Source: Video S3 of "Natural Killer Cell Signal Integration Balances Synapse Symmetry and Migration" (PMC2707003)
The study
The authors ask how natural killer (NK) cells combine signals from activating receptors (such as NKG2D), inhibitory receptors (such as NKG2A, which pairs with CD94) and the integrin LFA-1, and how this relates to cell shape, actin organisation and movement. They place cells on glass coated with antibodies or ligands for these receptors, alone or in combination, and film the contact with the glass.

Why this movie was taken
It is one of a set comparing coatings. Here a cell of the human NK line NKL, expressing YFP-actin, is on a slide coated only with antibody to the inhibitory receptor NKG2A. There is a single greyscale panel: brightness reports YFP-actin near the glass, imaged by total internal reflection fluorescence (TIRF) microscopy, which lights only the thin layer next to the slide. Scale bar 5 µm. Playback is 15 times real speed; the frame interval is not stated and no clock is printed.

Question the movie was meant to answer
How is actin distributed where the cell contacts this surface, and how do the distribution and the contact area behave over time?

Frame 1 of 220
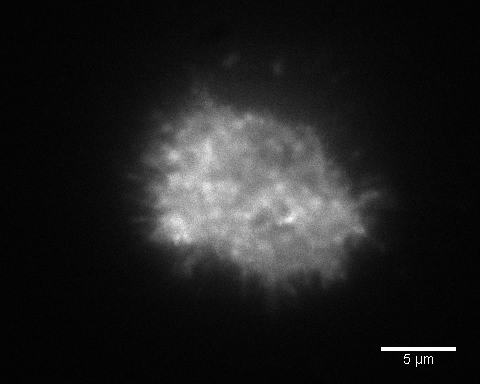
An NK cell decides whether to kill by weighing receptor signals at its contact with another cell. Activating receptors such as NKG2D drive tyrosine phosphorylation and Vav/Rac-dependent actin assembly, and LFA-1 adds adhesion. NKG2A, paired with CD94, normally binds HLA-E on healthy cells; its ITIMs recruit SHP-1, which in other work dephosphorylates Vav1 (PMC8903836) and so should restrain actin growth. Here the NKL cell meets only anti-NKG2A, with no activating or integrin ligand supplied, so the film asks what actin does when inhibition is the only deliberate signal. The antibody also tethers the cell physically, so contact alone need not mean active spreading.

The cell already holds an oval footprint roughly 16 by 11 µm, about 140 µm² in area. YFP-actin lies throughout it as a mottled cortical meshwork, with denser patches on one flank and a short bright accumulation beside small actin-poor gaps near the middle. It has not built the continuous dense peripheral ring typical of activating lymphocyte synapses. Its ragged margin carries fine spikes, probably filopodia or microvilli touching the glass. Because TIRF also dims where membrane lifts away, the gaps could be actin clearances or poor apposition. One frame cannot show whether this contact is growing, stable or shrinking.

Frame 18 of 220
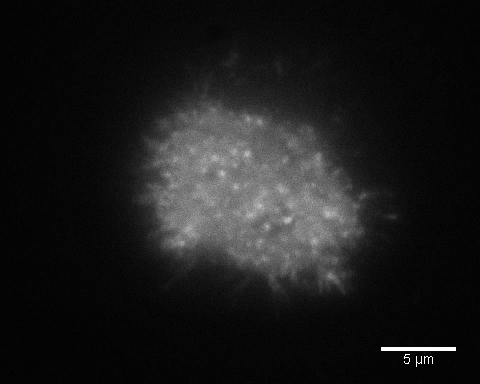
The NKL cell holds its contact without spreading: its outline barely changes and its area stays near 140 µm², so anti-NKG2A seems to anchor the cell without driving sustained outward growth. Within that stable contact, actin keeps turning over. Small YFP-actin foci appear, brighten and fade within several frames all across the footprint, while the dense patch on one flank disperses and no peripheral ring forms. These foci could be brief Arp2/3-driven patches, perhaps at endocytic or podosome-like sites, or microvilli seen end-on; actin alone cannot separate these.

The central actin-poor gaps persist, with bright foci flickering beside them. At the margin, spikes keep rearranging, and one cluster becomes denser and reaches slightly outward, a local protrusion without a broad lamella behind it.

The abrupt sharpening early on probably reflects focus, so the "mottled meshwork" noted earlier was partly blurred foci. The overall dimming may be bleaching rather than actin loss.

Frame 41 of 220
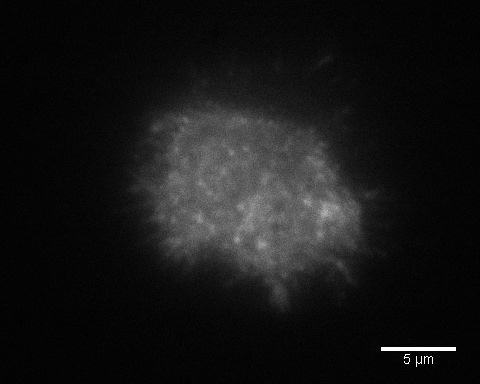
The NKL cell keeps its contact nearly constant in extent while its edge probes and withdraws, so anti-NKG2A still holds it without triggering coordinated spreading. On the flank beside the notch, a thin spike becomes a narrow, blunt protrusion about 2–3 µm long, but no broad lamella follows and its actin signal is weaker by the end. Another spike on the neighbouring flank thickens and then fades, and the spike cluster noted earlier thins out. This looks like local, short-lived actin assembly that never links up around the margin, probably because strong Vav/Rac input is absent.

Inside, foci keep turning over at a similar number. Two larger actin patches assemble in the second half of the interval: one near the centre from about frame 31, and a denser one on the flank toward the spiky end from about frame 35, which is the densest actin by frame 41. The cortex can therefore concentrate actin at particular places without activating ligand. The central gaps have largely filled in, so they were temporary clearances or lifted membrane. A loss of focus at frames 27–30 and probable bleaching make overall brightness a poor measure of actin loss.

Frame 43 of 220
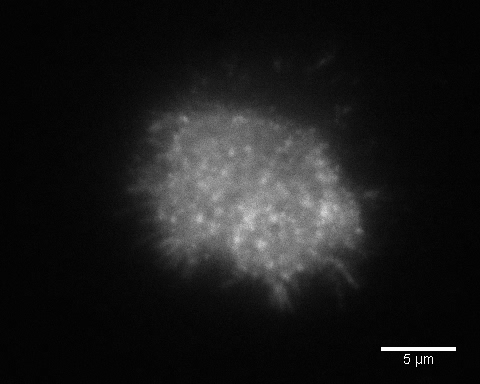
The NKL cell keeps the same contact over these two frames: the outline does not advance, and the flank patch and the brightest foci stay in place. YFP-actin brightens by about 30% almost everywhere at once, protrusions included. A burst of polymerisation would be unlikely to act so evenly and so fast, so a focus or illumination change, or the ventral cortex settling closer to the glass, is more likely. Bleaching cannot reverse, so some of the earlier dimming was probably optical too.

Relative to this brighter background, the foci and the two actin patches stand out slightly less, not more, which also argues against new assembly at those sites. The blunt protrusion now looks like a bundle of fine spikes rather than a sheet, and the neighbouring thin spike persists. Faint specks beyond the opposite margin may be filopodial tips touching the glass, or membrane left behind. Still no peripheral actin ring forms.

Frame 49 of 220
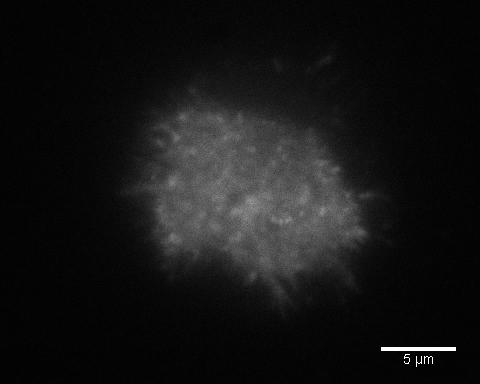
The NKL cell keeps remodelling actin locally inside a footprint that neither spreads nor retracts. The clearest event is near the centre: a single focus beside a small actin-poor spot grows into a curved chain about 1.4 µm long, stands out for several frames, then weakens into a row of separate puncta. Because it gains contrast while the rest of the cell dims, it is probably real local assembly, perhaps Arp2/3-driven actin around a membrane invagination or vesicle, or a podosome-like cluster. No membrane marker is present to tell these apart.

Elsewhere, many foci fade and the dense flank patch shrinks to a few small spots, so that patch is not a lasting structure. At the margin, the blunt protrusion splays into fine spikes and short spikes shift on other flanks, still without a lamella or peripheral actin ring. The general brightening noted at frame 43 reverses almost at once, which supports an optical cause.

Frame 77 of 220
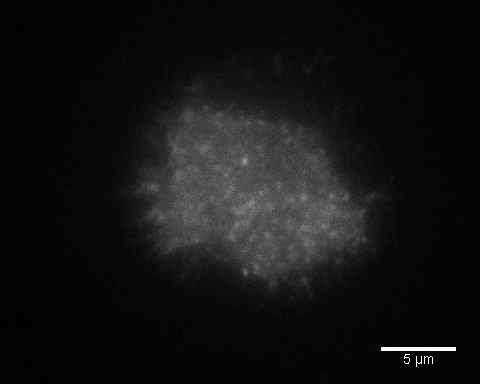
The NKL cell keeps its tethered contact but draws in slightly at a few places, while its ventral actin continues as scattered, short-lived foci. The spike bundle that splayed from the blunt protrusion shortens by about 1 µm, leaving small puncta along that edge, and the neighbouring notch becomes a smoother, slightly deeper arc. The upper part of the flank beyond it also recedes by roughly half a micrometre, yet spikes just below stay extended and gain actin. Such offsetting changes suggest local protrusion and withdrawal rather than coordinated spreading or collapse.

Inside, the curved actin chain is gone within about five frames, so it was transient. A separate patch near the centre, about 2.4 µm from where the chain stood, stays dense to about frame 61, weakens by frame 70 and returns as a short ridge, hinting at a favoured assembly site there. Foci meanwhile become distinct along one margin, fade, and are succeeded by others elsewhere; one bright focus appears only at the end. Continued turnover argues that NKG2A engagement does not simply shut down actin assembly, though unchanged basal activity could explain it too. No peripheral ring forms.

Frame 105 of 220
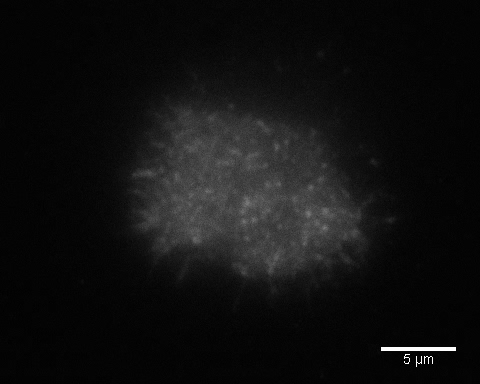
The NKL cell still neither spreads far nor lets go of the anti-NKG2A surface, but its edge has become more spiky and its contact has grown by a few percent. The flank that had drawn in near the spike cluster refills in two stages: its part next to the notch pushes out steadily from about frame 80, by 0.6–0.8 µm, while the part above it edges out, slips back, and then gains about 0.5 µm or more over the last four frames as fine YFP-actin spikes fan out. Spikes also appear beside the notch and along the neighbouring margin. They are probably filopodia or microvilli lying on the glass. The earlier withdrawal was therefore reversible. On the opposite flank, one spike persists for much of the interval and then weakens, so individual spikes can outlast many internal foci.

Inside, the single bright focus is lost within about five frames. The central ridge breaks into puncta, blurs, and gives way to a new cluster of foci nearby, strengthening the idea of a favoured assembly site there. Short streaks also appear among the foci, perhaps small bundles or tilted microvilli. Actin remains dynamic but local, with no broad lamella or peripheral ring, as expected if inhibitory receptor contact alone gives little spreading drive.

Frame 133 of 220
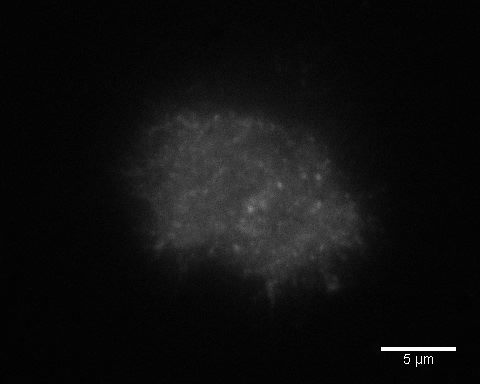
The NKL cell keeps its anti-NKG2A contact but exchanges one set of spikes for another, while actin assembly returns to the centre. Spikes beside the notch persist for about 25 frames before fading, so they outlast most internal foci. New processes replace them late: a tapering spike emerges from the flank beyond the notch at about frames 127–131, and over the same frames short spikes on the neighbouring flank give way to a protrusion with a blunt, actin-rich tip. Each is assembled afresh, so the edge is cycling processes rather than just losing them. The flank that had refilled loses its prominent spike and draws in by about 0.7 µm low down, perhaps because processes retract or lift out of the TIRF layer.

Inside, the central cluster blurs into weak puncta, then bright foci reappear at nearly the same place within the last five frames. Since the surrounding actin does not brighten with them, this is probably local assembly, and recurrence strengthens the favoured-site idea. Membrane pressing closer to the glass there remains possible. With no lamella or actin ring forming, the contact still looks like tethering with basal actin turnover, although the film cannot show whether NKG2A signalling restrains it.

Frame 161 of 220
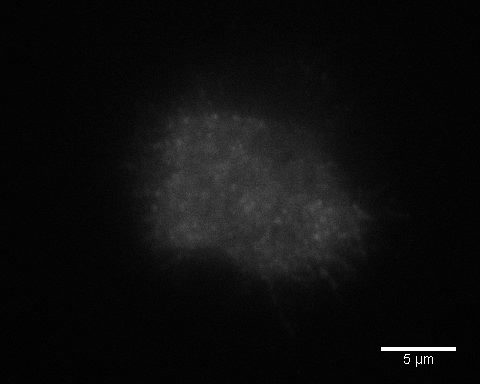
The NKL cell still holds its anti-NKG2A contact without spreading, but its edge probes further with fine processes. The thin spike beside the notch persists and lengthens to about 4 µm as it becomes fainter, and another reaches out from the far flank late on. These are probably filopodia, which could test for ligand with little actin investment. The blunt, actin-rich tip is lost within about five frames, and a thin spike then occupies that area. In the last few frames the shoulder between the upper margin and the far flank dims and seems to recede, through retraction or lifting from the glass.

Near the centre, actin foci reorganise into a curved ridge about 2 µm long that remains recognisable for at least ten frames and fades by about frame 150. A compact patch then assembles at the same site, peaks at about frame 158 and is already weakening at the end. This favoured site therefore hosts structures longer-lived than most scattered foci, perhaps around an invagination, and rebuilds them after they are lost. The cell-wide brightening midway quickly reverses and is probably optical. With still no ring or lamella, local assembly continues without coordinated spreading.

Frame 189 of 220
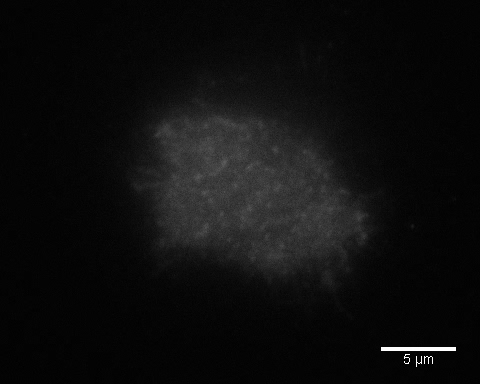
The NKL cell keeps its tethered footprint while exchanging one set of fine processes for another. The long spike beside the notch fades over about ten to fifteen more frames and then disappears, by retracting or lifting off the glass. Spikes fan out on the opposite flank, where a neighbouring corner gains actin. Near the spiky end, the thin spike that had replaced the blunt tip persists, and its tip pushes about 2 µm further out by about frame 181, so one process extends as the other is lost. Faint hooked YFP-actin structures several micrometres beyond the upper margin persist through much of the interval, probably filopodial tips touching down while their shafts arch above the TIRF layer.

The receding shoulder noted earlier regains signal and foci over roughly six to twelve frames, so it was a brief lift or focus effect rather than lasting retraction.

At the central site, actin passes from patch to elongated ridge to separate foci to one bright focus, then fades. A short streak appears elsewhere, so the favoured site is not continuously active. Assembly remains local and unlinked, without a ring or lamella; this fits weak spreading drive but does not prove NKG2A-mediated restraint.

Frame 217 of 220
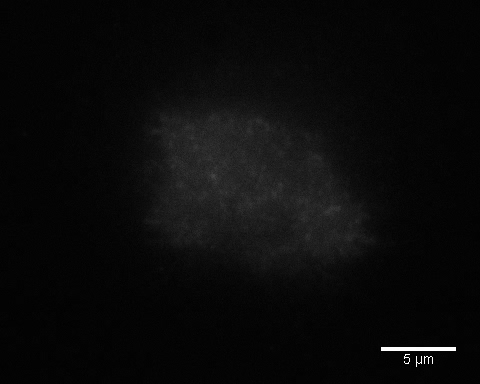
The NKL cell ends this interval still anchored to anti-NKG2A, with a contact of similar overall extent, but its ventral actin becomes uneven. On the flank beyond the notch and below the centre, YFP-actin falls by about a fifth relative to the rest of the footprint, while the outline there hardly moves. A region that stays bounded but dims has probably lost cortical actin or lifted slightly from the glass; bleaching alone would dim the whole contact alike. At the margin, the fine process late in the last interval disappears within about five frames, and the protruding corner beside it fades and draws in by about 0.8 µm. A short spike at the neighbouring spiky end instead persists over roughly the last 15 frames.

Elsewhere assembly continues. Near the centre, one focus at the favoured site lasts about five frames and is lost, while another appears later on the opposite side and persists to the end. Near the spiky end, a focus gives way to a patch and then a short streak, so repeated assembly is not confined to the central site. No peripheral ring or lamella forms. Whether NKG2A signalling limits spreading, or activating input is simply missing, requires the other coatings.

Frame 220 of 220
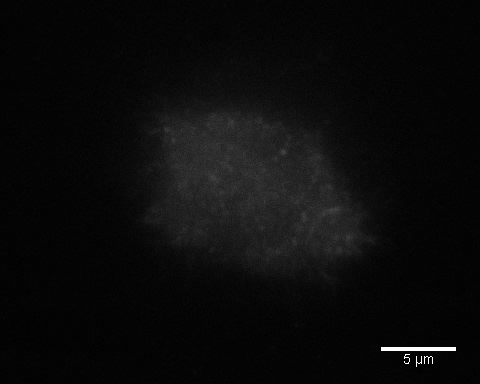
The NKL cell finishes with its anti-NKG2A contact unchanged in extent, while cortical actin is still being reassigned from site to site. A focus emerges between the centre and the far flank, faint for two frames and then the most distinct in the footprint, as the focus that had lasted to the previous note softens into a dim patch. Because one gains while the other loses, local assembly and disassembly are more likely than a focus change. Near the spiky end, the short streak persists and becomes a thin, curved line, probably a small bundle or actin along a membrane fold. Foci beside it also become clearer, although slightly sharper focus may contribute. The flank beyond the notch and below the centre remains actin-poor, so that clearance or lift outlasts these small events.

Across the film, actin stays punctate and dynamic within a nearly constant contact, with no lasting ring or lamella. NKG2A engagement therefore permits tethering and basal turnover; whether it actively restrains spreading remains untested here.

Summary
NK cells weigh activating, inhibitory and integrin signals, and actin assembly determines whether a contact spreads into a synapse. In other work, SHP-1 recruited by inhibitory receptors dephosphorylates Vav1 (PMC8903836), which should oppose actin growth. Here an NKL cell, given only anti-NKG2A, already held a footprint of roughly 16 by 11 µm at frame 1. Its area stayed between about 138 and 153 µm², greatest near frame 112 and back to about 143 µm² at frame 220. Its ventral actin was mottled at first, then appeared as scattered foci, typically lasting about five frames, though a few persisted for 20 or more. A curved chain formed and was lost around frames 45–53. About 2.4 µm from it, a central site built patches or ridges repeatedly (near frames 37, 55, 106, 133, 158 and 201), and a second site near the spiky end did so near frames 41, 86 and 213. The edge extended and lost blunt protrusions and fine spikes, including one about 4 µm long at frame 161. From about frame 160, actin slowly thinned on the flank beyond the notch without that edge retreating much. Anti-NKG2A probably tethered the cell while basal actin turnover continued. The frame interval is not given; companion films at the same stated speed carry clocks showing one frame per second, so this film may cover about 3.7 minutes.

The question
The movie answers the descriptive question fairly clearly but the mechanistic one only partly. YFP-actin lies across the whole contact as a diffuse cortex with punctate foci, and no lasting peripheral ring or broad lamella forms: the outer band stays at about 0.75–0.8 of the interior signal throughout. Contact area varies by only about 10%, with reversible local changes at the edge (frames 77–105 and 161–189). In the companion film on anti-NKG2D alone, by contrast, the contact more than doubles in area and the outer band becomes brighter than the interior, so such a response is readily seen when it occurs. Dimming, probably from bleaching and focus, and frequent cell-wide jumps in brightness make total actin unreliable. The film misses initial landing, so how the footprint formed is unknown. One cell per coating cannot show whether NKG2A restrains spreading or activating input is simply absent.

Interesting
1. Actin reassembles repeatedly at a central site and at a second one near the spiky end. These could mark endocytic or podosome-like sites, or closely apposed membrane. Recurrence is fairly certain; identity is not. Co-image a membrane dye, clathrin, Arp2/3 and vinculin, and test CK-666.

2. Some marginal spikes outlast most internal foci: spikes beside the notch last about 25 frames (frames 103–127) and the long one about 40 (frames 131–173). They may be formin-built filopodia, whereas the foci may be branched Arp2/3 patches. The lifetime difference is moderately certain, since a few foci also last long; the mechanism is speculative. Track lifetimes at a known frame rate with SMIFH2 or CK-666, confirming by knockdown because both drugs can have off-target effects.

3. Faint actin specks and hooks lie several micrometres beyond the margin through most of the film (frames 1–189) and change shape. They could be tips of arched filopodia exploring the surface, or shed membrane. I favour tips, with low confidence. Combine TIRF with confocal or lattice light-sheet imaging and a membrane marker to see whether they connect to the cell, and compare uncoated or poly-lysine slides to test whether NKG2A matters.

